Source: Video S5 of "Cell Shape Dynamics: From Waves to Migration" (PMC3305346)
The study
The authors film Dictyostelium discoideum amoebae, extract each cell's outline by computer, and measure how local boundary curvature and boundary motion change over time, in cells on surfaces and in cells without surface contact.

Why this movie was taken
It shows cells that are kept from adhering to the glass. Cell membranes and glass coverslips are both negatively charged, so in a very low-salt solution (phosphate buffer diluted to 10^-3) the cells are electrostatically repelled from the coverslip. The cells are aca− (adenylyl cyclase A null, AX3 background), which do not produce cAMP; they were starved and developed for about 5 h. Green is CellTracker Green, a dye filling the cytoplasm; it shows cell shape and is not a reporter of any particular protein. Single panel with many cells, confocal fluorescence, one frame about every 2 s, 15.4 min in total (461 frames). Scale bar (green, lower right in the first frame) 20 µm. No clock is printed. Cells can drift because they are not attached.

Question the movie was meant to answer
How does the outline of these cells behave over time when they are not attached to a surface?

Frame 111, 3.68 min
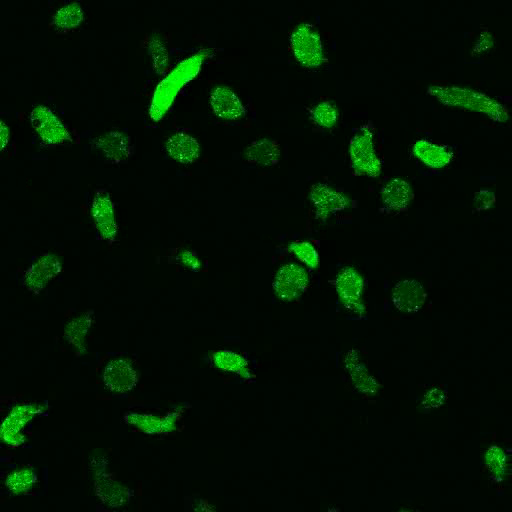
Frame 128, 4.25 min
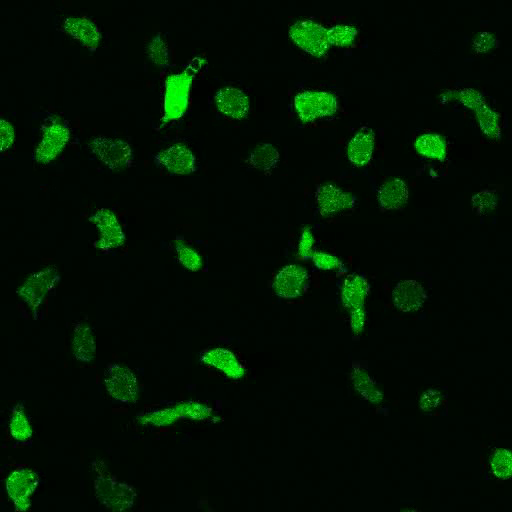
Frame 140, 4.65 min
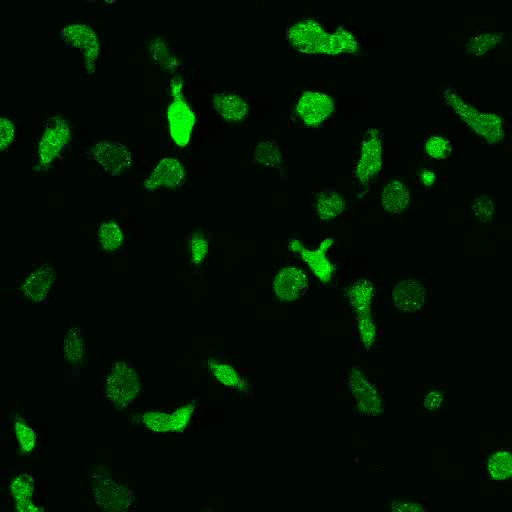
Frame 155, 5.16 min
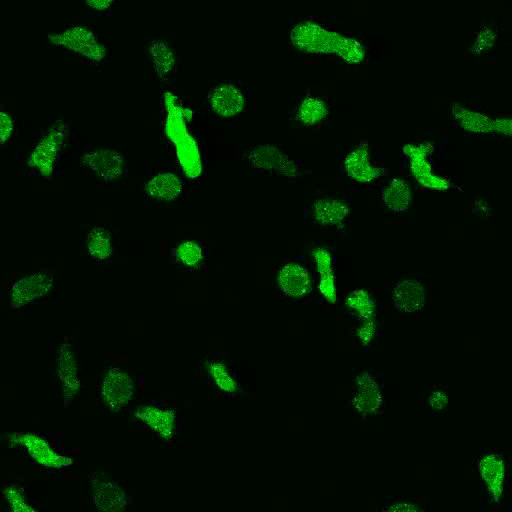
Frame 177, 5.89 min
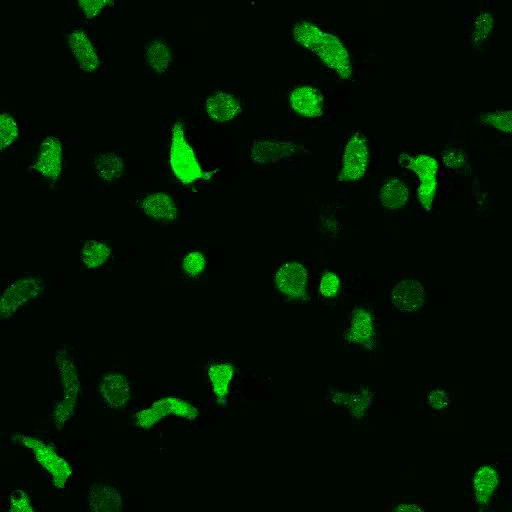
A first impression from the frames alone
Bulges almost stand still in the field while the body advances, which is too little slip for inefficient paddling. Seen: between 4.75 and 5.16 min the bulge slips back 1-2 µm while the cell's centre advances about 5 µm. The body therefore gains most of the bulge's rearward travel. The lower-centre cell's losing arms also nearly hold position. Inference: a bump paddling through water should give forward speed that is only a fraction of its rearward speed. A ratio near 0.7-0.8 points to hidden traction on glass, to a neighbour or debris acting as a hold, or to whole-surface treadmilling along an elongated body. These make different predictions, and the notes do not separate them.

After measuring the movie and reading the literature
Most side bulges slip backward; showcased example misleads
In amoebae kept from sticking to glass, 167 of 214 tracked side bulges drifted backward in the field, typically about as fast as their cell moved forward, and the one bulge that seemed to stand still was distorted by parts of the cell leaving and re-entering the focal slice.

A cell that swims by pushing bumps backward through water must let those bumps slip. The first reader saw a bulge that barely slipped while its cell advanced, and suspected a hidden grip. No contact image, 3-D volume or water tracer exists here, so grip, surface flow and water motion in moving cells remain untested.

The endpoints are right: between frames 143 and 155 the brightest cell's centre advances 5.9 µm and the bulge ends within about 1 µm of its start (by eye). The path is not. For the first 12 s the arm tip moves forward with the cell. Most of the body's advance then happens in about 4 s, as the rear drops out of the confocal slice and a new front appears in it; section area falls to 109 µm² and recovers to 150. The arm nearly vanishes and returns as a separate blob. One slice through such a cell cannot give a propulsion ratio. In the second cell named, one arm slips at 18 µm/min and another at 8, the latter holding for part of its life.

Across the field, 214 bulges from 47 tracks began in the front half and travelled rearward. Of these, 167 slipped backward in the field, at a median 5.3 µm/min against a body speed of 5.1; 80 slipped more than twice as fast as the body. Typical slip is thus real but modest. Evidence the other way: 61 of 214 nearly stood still, 77 had a ratio of at least 0.7, and without the travel filter the median slip is only 2.7 µm/min. Slip is also well below the paper's 36 against 8 µm/min, although the tracker recovers such speeds in synthetic cells. So the reader's low slip is partly right on average, but no single cause follows.

Could still bulges be gripping? Three of 11 round objects stay put at 0.3-9% of free diffusion, so not everything here is free. None of the three is an advancing cell. A shared movement of 1.7-2.5 µm/min also means the field may not be the frame of the water.

The question is old. Howe and colleagues report that projections on swimming amoebae stay still in the medium, hence are not paddles, and found no surface flow. Van Haastert reports bumps moving back at 13 µm/min and a drag balance that suffices. The source paper sides with moving waves. What is left as new is a slip distribution for one movie and a note that a few round cells are held; the flagged event is not evidence of traction.

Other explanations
1. Hidden grip on glass. For: 3 of 11 distinct round objects are held well below free diffusion (2-min mean squared displacement 0.3%, 4% and 9% of the value for a free sphere in water); a fourth, at about 25%, could be explained by slowing near the wall; the other 7 are at 50% or more. Against: none of the 3 is an advancing cell, and no contact image exists. Part of the low-slip tail 30%; main cause 20%.

2. Rearward surface flow. Untestable with a cytoplasmic dye; Howe et al. found none in swimming or crawling amoebae. 5%.

3. Drift or water flow. Non-held round tracks move +1.7±0.4 µm/min in y and elongated ones +2.5±0.4; common taxis is equally possible, and held tracks were selected for low motion. It cannot give 5.9 µm in 24 s, but could shift slip in the field by up to about 2 µm/min. Contributes 40%; sole cause 5%.

4. Neighbour or debris: none touches the arm in the slice; out-of-plane contact not excluded. 5%.

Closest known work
Nearest: PMC3770602 (Howe et al. 2013, passages opened). It summarises their group's earlier swimming study: lateral projections of swimming Dictyostelium 'remained stationary with respect to the medium', so are not paddles; rearward surface flow was proposed, then tested and rejected. Same observation and inference as the finding. Differs: Ficoll, cAMP gradient, Ax2. The earlier study itself was not available (id tried from memory).

PMC3212573 (Van Haastert 2011, opened): side bumps move rearward at about -13 µm/min in tail-held cells, similarly in swimming ones; swimming about 3 µm/min; a drag balance predicts 3.5. Opposite conclusion.

PMC3305346 (source, opened): 36 vs 8 µm/min.

Left as new: only a slip distribution for this one movie, and the 3 held round objects.

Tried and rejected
First bulge box followed the wrong cell (discarded). Tip-speed fits past frame 149 are discarded because the tracker jumps to a neighbour. The correlator read +4.5 µm/min for a truly still bump at 8 s lag, so it is only support. Kymographs show slanted bands but are broken where cells round up. S4 was not measured in the lab frame because its crop follows the cell. The cliff tracker gave only 5 usable bulges and noisy lengths. The unfiltered ratio of 0.85 over 653 peaks, nearer the first reader's figure, was not used as headline because it includes non-travelling corners and tail features. Held-cell count corrected from 'several' to 3 of 11: two tracks are the same cell, and one case was too weak.

